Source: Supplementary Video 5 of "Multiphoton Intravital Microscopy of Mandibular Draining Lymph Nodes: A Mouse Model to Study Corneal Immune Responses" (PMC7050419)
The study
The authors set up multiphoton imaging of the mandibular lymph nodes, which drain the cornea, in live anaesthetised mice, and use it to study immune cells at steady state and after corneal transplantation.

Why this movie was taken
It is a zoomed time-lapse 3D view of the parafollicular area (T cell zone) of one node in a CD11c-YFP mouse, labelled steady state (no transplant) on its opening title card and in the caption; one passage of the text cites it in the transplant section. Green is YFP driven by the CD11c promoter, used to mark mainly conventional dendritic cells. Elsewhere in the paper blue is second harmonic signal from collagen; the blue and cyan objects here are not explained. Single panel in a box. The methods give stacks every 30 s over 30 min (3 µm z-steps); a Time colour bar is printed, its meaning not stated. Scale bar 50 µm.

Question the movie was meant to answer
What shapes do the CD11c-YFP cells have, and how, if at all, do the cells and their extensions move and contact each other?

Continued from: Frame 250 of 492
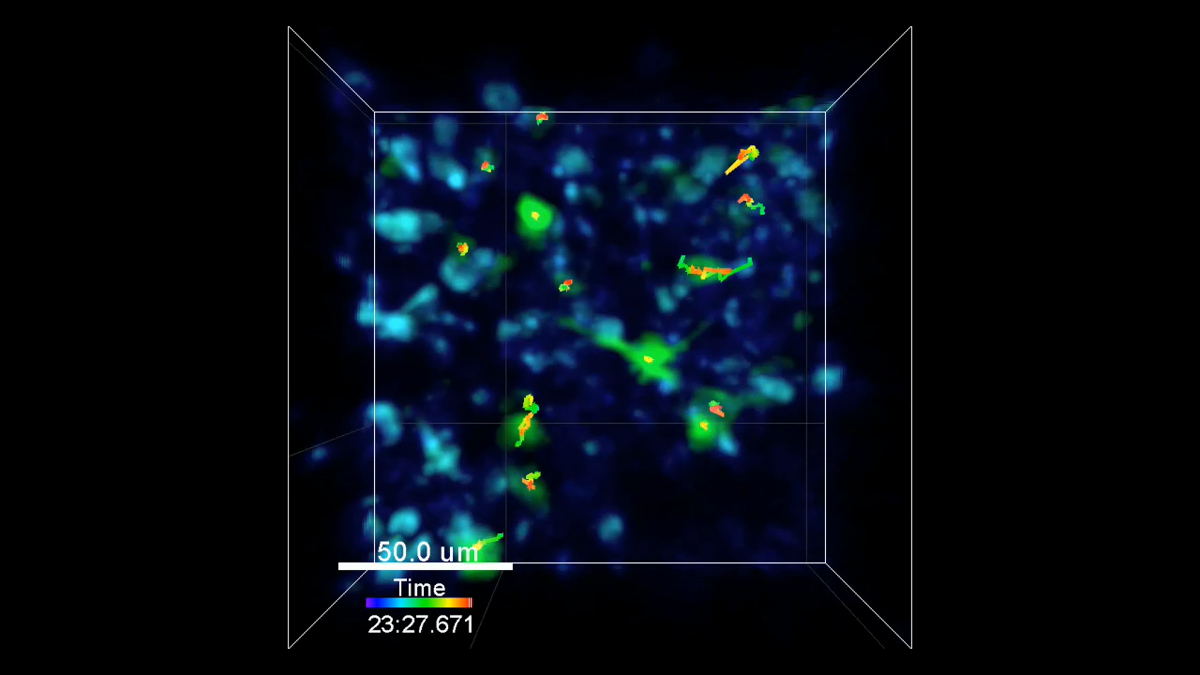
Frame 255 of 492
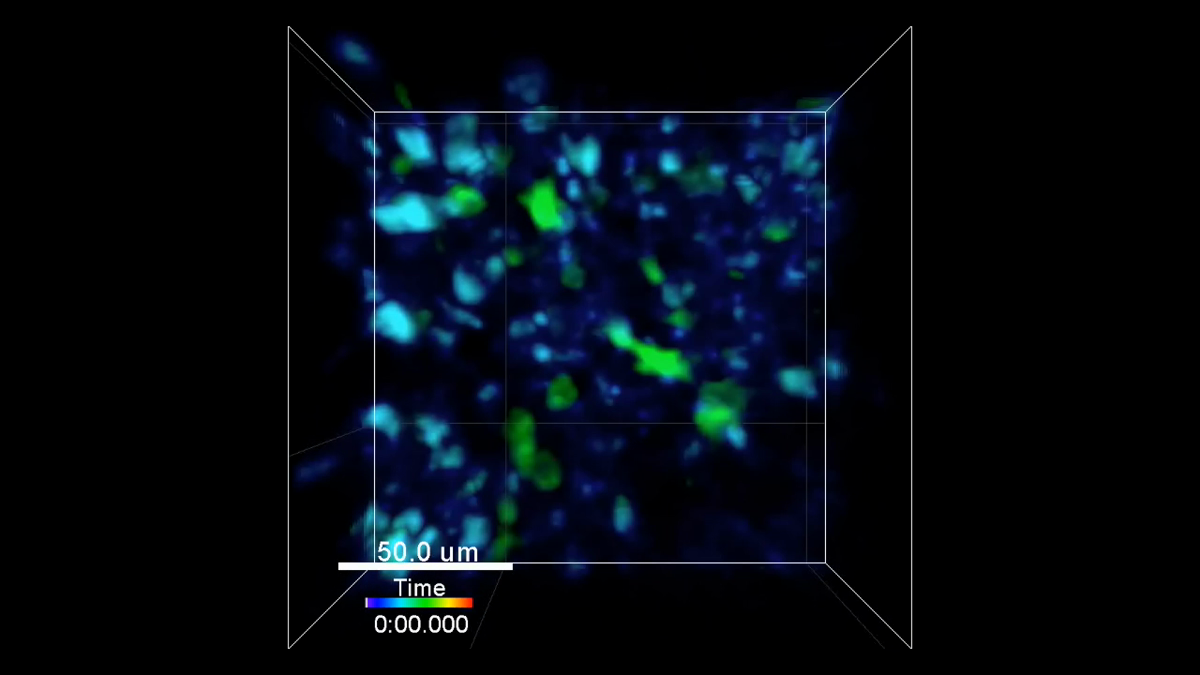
The movie has returned to its first time point, so the central dendritic cell has not suddenly lost its branches: the clock goes from 24:04 back to 0:00 and the starting arrangement reappears. At 24:04 every signal drops back from the brightened level of 23:27, so fading across that one step cannot be called retraction or a change in CD11c promoter activity. Compared with 21:36, when brightness was similar, the right arm is nonetheless shorter, reaching about 8 µm from the body centre instead of about 11 µm, while the lower protrusion and long extension are kept. Gradual withdrawal or thinning of that arm is therefore likely.

Seeing start and end side by side supports anchored remodelling. Over 24 min the central body stays within about 3–4 µm of its origin, yet its blunt extension becomes a long process and its outline turns star-shaped. The bright cell above also stays within a few micrometres but changes from angular to rounder. Adhesion to the stromal network probably holds such bodies while actin reshapes their edges, though neither is labelled. Dimmer cells are rearranged more, consistent with the crawling seen earlier.

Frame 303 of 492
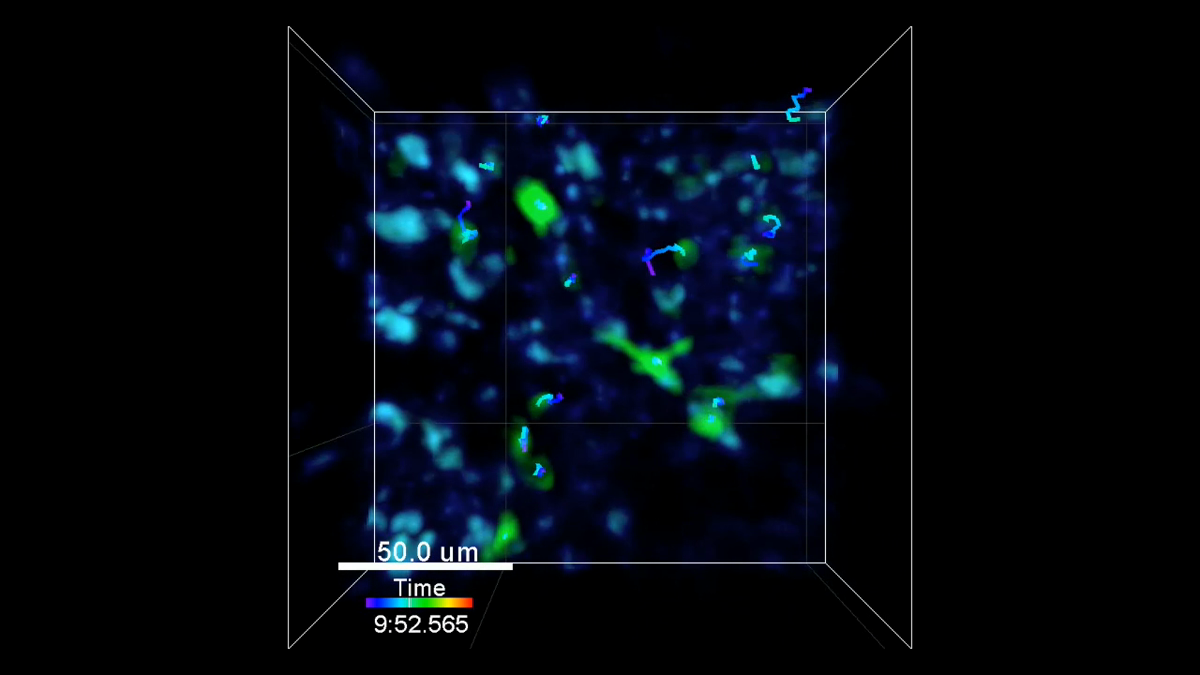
This is the first ten minutes replayed, so it adds timing and not a second sample: the dendritic cells remodel in bursts, and the small YFP cells crawl in stop-and-go steps. The central cell is already probing by 0:37, when a nub rises from its upper flank. The nub persists with changing shape, becomes a sharp spike near 5 min, and is absorbed by about 7:30. Meanwhile a separate bulge appears at the far end near 4 min and becomes the roughly 10 µm arm between about 5 and 10 min, with its tip slightly swollen. The arm therefore does not grow from the nub; one trial protrusion fails while another, begun later, succeeds. The older extension is kept throughout, so actin assembly was probably switched on at new sites without dismantling the existing process.

The small cell that turns sharply covers about 7 µm in the first 75 s, pauses until past 3 min, then moves off in a new direction. The cell beside the large second-signal neighbour makes most of its move between about 3 and 5 min, then lingers. Pausing and turning suit local searching better than steady directed travel, though two tracks cannot settle it, and what those cells are remains uncertain.

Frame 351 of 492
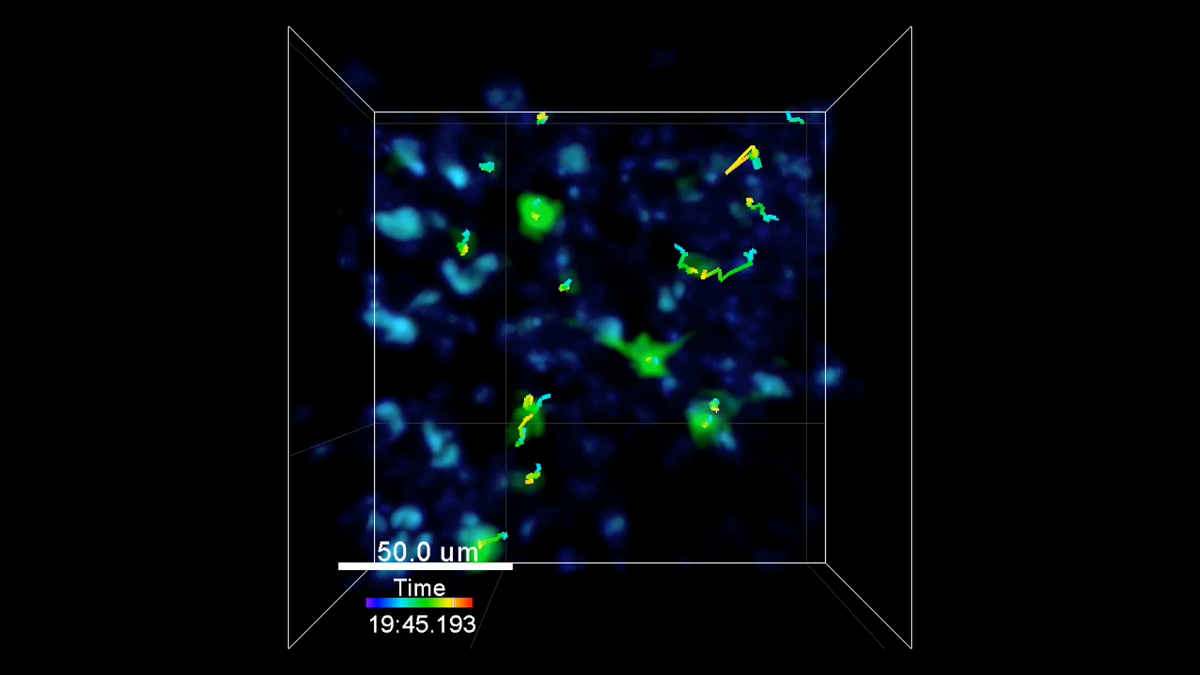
This is the second ten minutes replayed, so it refines timing without adding a new sample: fast approach gives way to slow association among the dim YFP cells, while the central dendritic cell reshapes gradually. The dim cell to the upper right first touches its neighbour's profile at 13:34, after closing a gap of about 9 µm within one 37 s step by stretching, and its trailing part follows by about 15 min. The two profiles then merge into one oval for the rest of the interval. Stretching, touching and then staying suits adhesion, but overlap in depth or a swapped track could mimic it.

In the lower pair, the lower cell spreads its lobe from about 14 to 15 min. The lobe's link thins until a dim patch stands apart from the cell at 17:17–17:54, and the patch lies against it again by 18:31. It could be an exploratory lobe with a thin neck or a separate dim cell. The lower cell itself moves several micrometres toward its partner, so the gap closes from both sides.

The central cell's arm is longest near 14–16 min and then shortens, while its body broadens and grows a lower point by about 17 min and an upper nub by 18:31. A faint process already runs past the dual-signal object near 15 min and stays about the same length to 19:45.

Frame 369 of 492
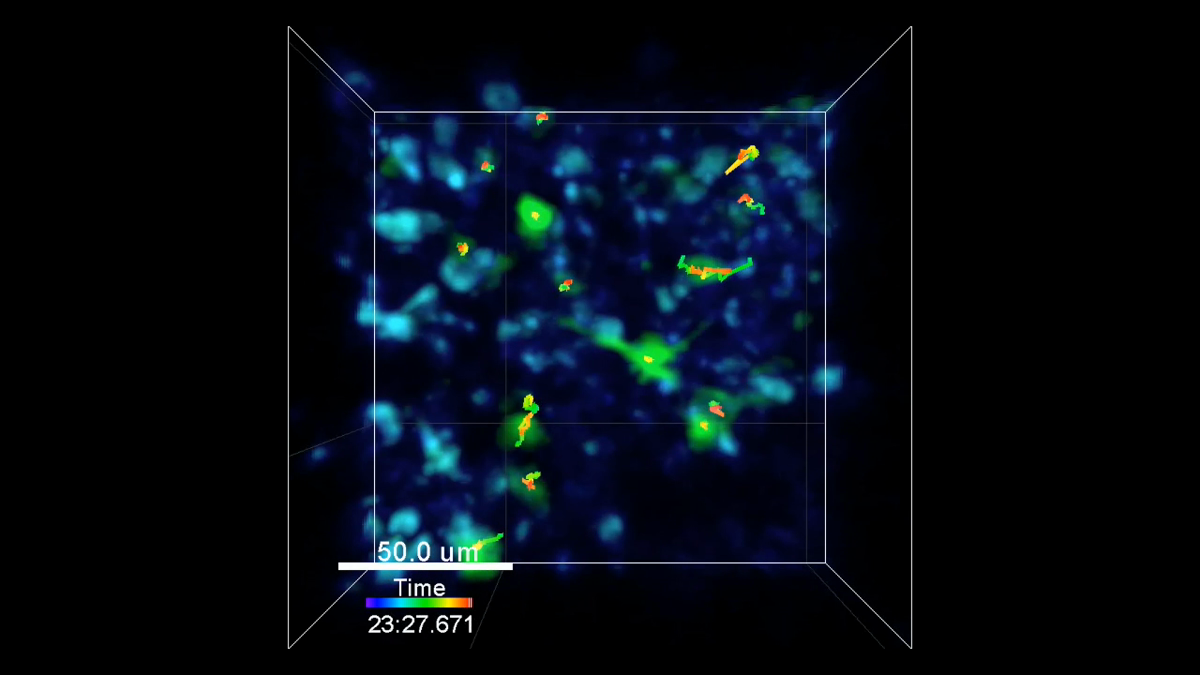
This is the same four minutes replayed, not a new sample, and it separates the central dendritic cell's lasting branches from its passing ones. The upper nub is withdrawn within about 37 s of its 20:22 peak and the right arm thins, whereas the lower protrusion and the long extension keep their length around a fixed body. Local control of actin turnover could give such differences. Both signals brighten together at 20:59, 22:13 and after, so the extension's clearer look then is not new growth.

The second-signal neighbours mostly hold their shapes. Beside a small, dim YFP cell, a crescent-shaped object stays a crescent, and the process on another object to its lower left is already about 10 µm long and changes little. Stable outlines here neither identify these objects nor rule out living cells.

In the adjoining pair to the upper right, the track jumps about 5 µm while YFP stays in place. The profile looks larger only in the brightened time points, so mixed track identities fit better than a sprint.

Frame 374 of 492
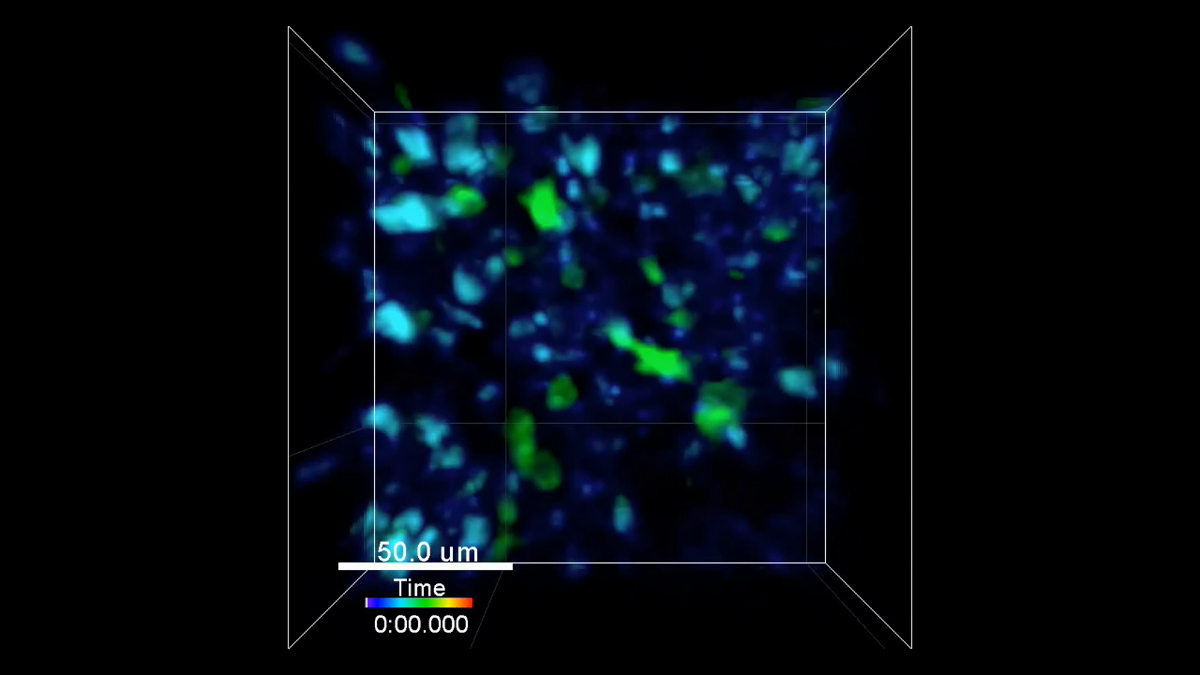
The movie has looped back to its first time point, so the dendritic cells have not reverted to simpler shapes, and no new sample is added. The last real step, 23:27 to 24:04, repeats the volume-wide return to lower brightness, so the loss of the central cell's faint arm thread in that step cannot be read as retraction by itself. Its body, lower point and long extension are kept.

Placing end beside start again does show something about the neighbours. A second-signal object at the left edge, compact at 0:00, ends with a process of roughly 10 µm reaching up and to the right while its body stays close to where it began. That process sprouted between about 5 and 7 min and was near full length by 12–15 min, when overall brightness was slowly falling, so it is not a product of the late brightening. Like the central dendritic cell, the object appears to remodel around a held body. This argues against a fixed collagen fibre and suggests a living cell, perhaps a stromal cell or macrophage, although a separate cell sliding in beside it could look similar. Anchored reshaping is therefore not unique to the YFP cells, and it cannot by itself identify a cell as dendritic.

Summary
In a lymph node's T cell zone, dendritic cells display antigen, and elsewhere resident ones attach to the stromal reticular network [PMC3438460] and sample passing T cells with mobile dendrites. This steady-state node fits that pattern over about 24 min, later replayed. At 0:00 the YFP cells are scattered, and the central one is elongated with a blunt extension. A nub on its flank rises by 0:37 and is absorbed by about 7:30, while a roughly 10 µm arm grows elsewhere between about 5 and 10 min, is longest near 14–16 min and then shortens. From about 15 min its older extension can be followed to roughly 28 µm. By 18:31 it is star-shaped; its upper nub is largely gone 37 s after 20:22, while its body stays within about 3–4 µm of its start. The bright cell above it rounds up but still pushes out brief lobes. Smaller YFP cells crawl 10–15 µm, pausing and turning, and two pairs come together, one at 13:34 and one by about 18:30. Local actin turnover probably drives the reshaping, with stromal adhesion holding bodies in place, but neither is labelled. Both signals brighten by about 1.6 times at 20:59 and between 22:13 and 23:27, then fall back, so late growth or fading must be judged between time points of similar brightness.

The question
Partly answered. The YFP cells are mixed in shape: elongated or angular, rounded or oval, and one clearly branched (0:00, frame 136; 9:52, frame 303; 20:22, frame 235). These frames clearly show that the central cell extends and reshapes its processes around a nearly fixed body, while some smaller cells crawl. Contacts are less certain. A YFP bridge to a second-signal neighbour forms by about 3 min and flickers without a lasting break, and two YFP pairs adjoin, but overlap in depth could mimic touching, and signalling is not shown. Some tracks may swap cells. T cells are unlabelled, and one field cannot establish typical behaviour. Frames 255–374 replay the sequence and are not a second sample.

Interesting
First, the central cell treats its protrusions differently: flank nubs are reabsorbed within minutes and the right arm shrinks after 16 min, while the long extension and, from about 17 min, the lower point persist. Some dendrites may be stabilised, perhaps by microtubules or stromal adhesion, while actin-rich tips probe. I am fairly sure of the difference, but not of its cause. Faster imaging with actin, microtubule and stromal reporters would test it.

Second, one compact second-signal object sprouts a process from about 5–7 min that reaches roughly 10 µm by 12–15 min and then stays, whereas a nearby crescent-shaped one keeps its shape over the last four minutes. They could be autofluorescent macrophages or stromal cells. I am moderately sure that the first is a living cell, but unsure of its type. Spectral imaging with macrophage and stromal markers would help.

Third, small, dim YFP cells crawl in stop-and-go steps, and one stretches across about 9 µm within 37 s to meet a neighbour and then stays. They could be newly arrived dendritic cells, or other CD11c-expressing cells such as NK or activated T cells [PMC4847787]. I am fairly sure of the crawling, but have low confidence in identity or adhesion. Lineage labelling, membrane reporters and finer depth sampling would test both.

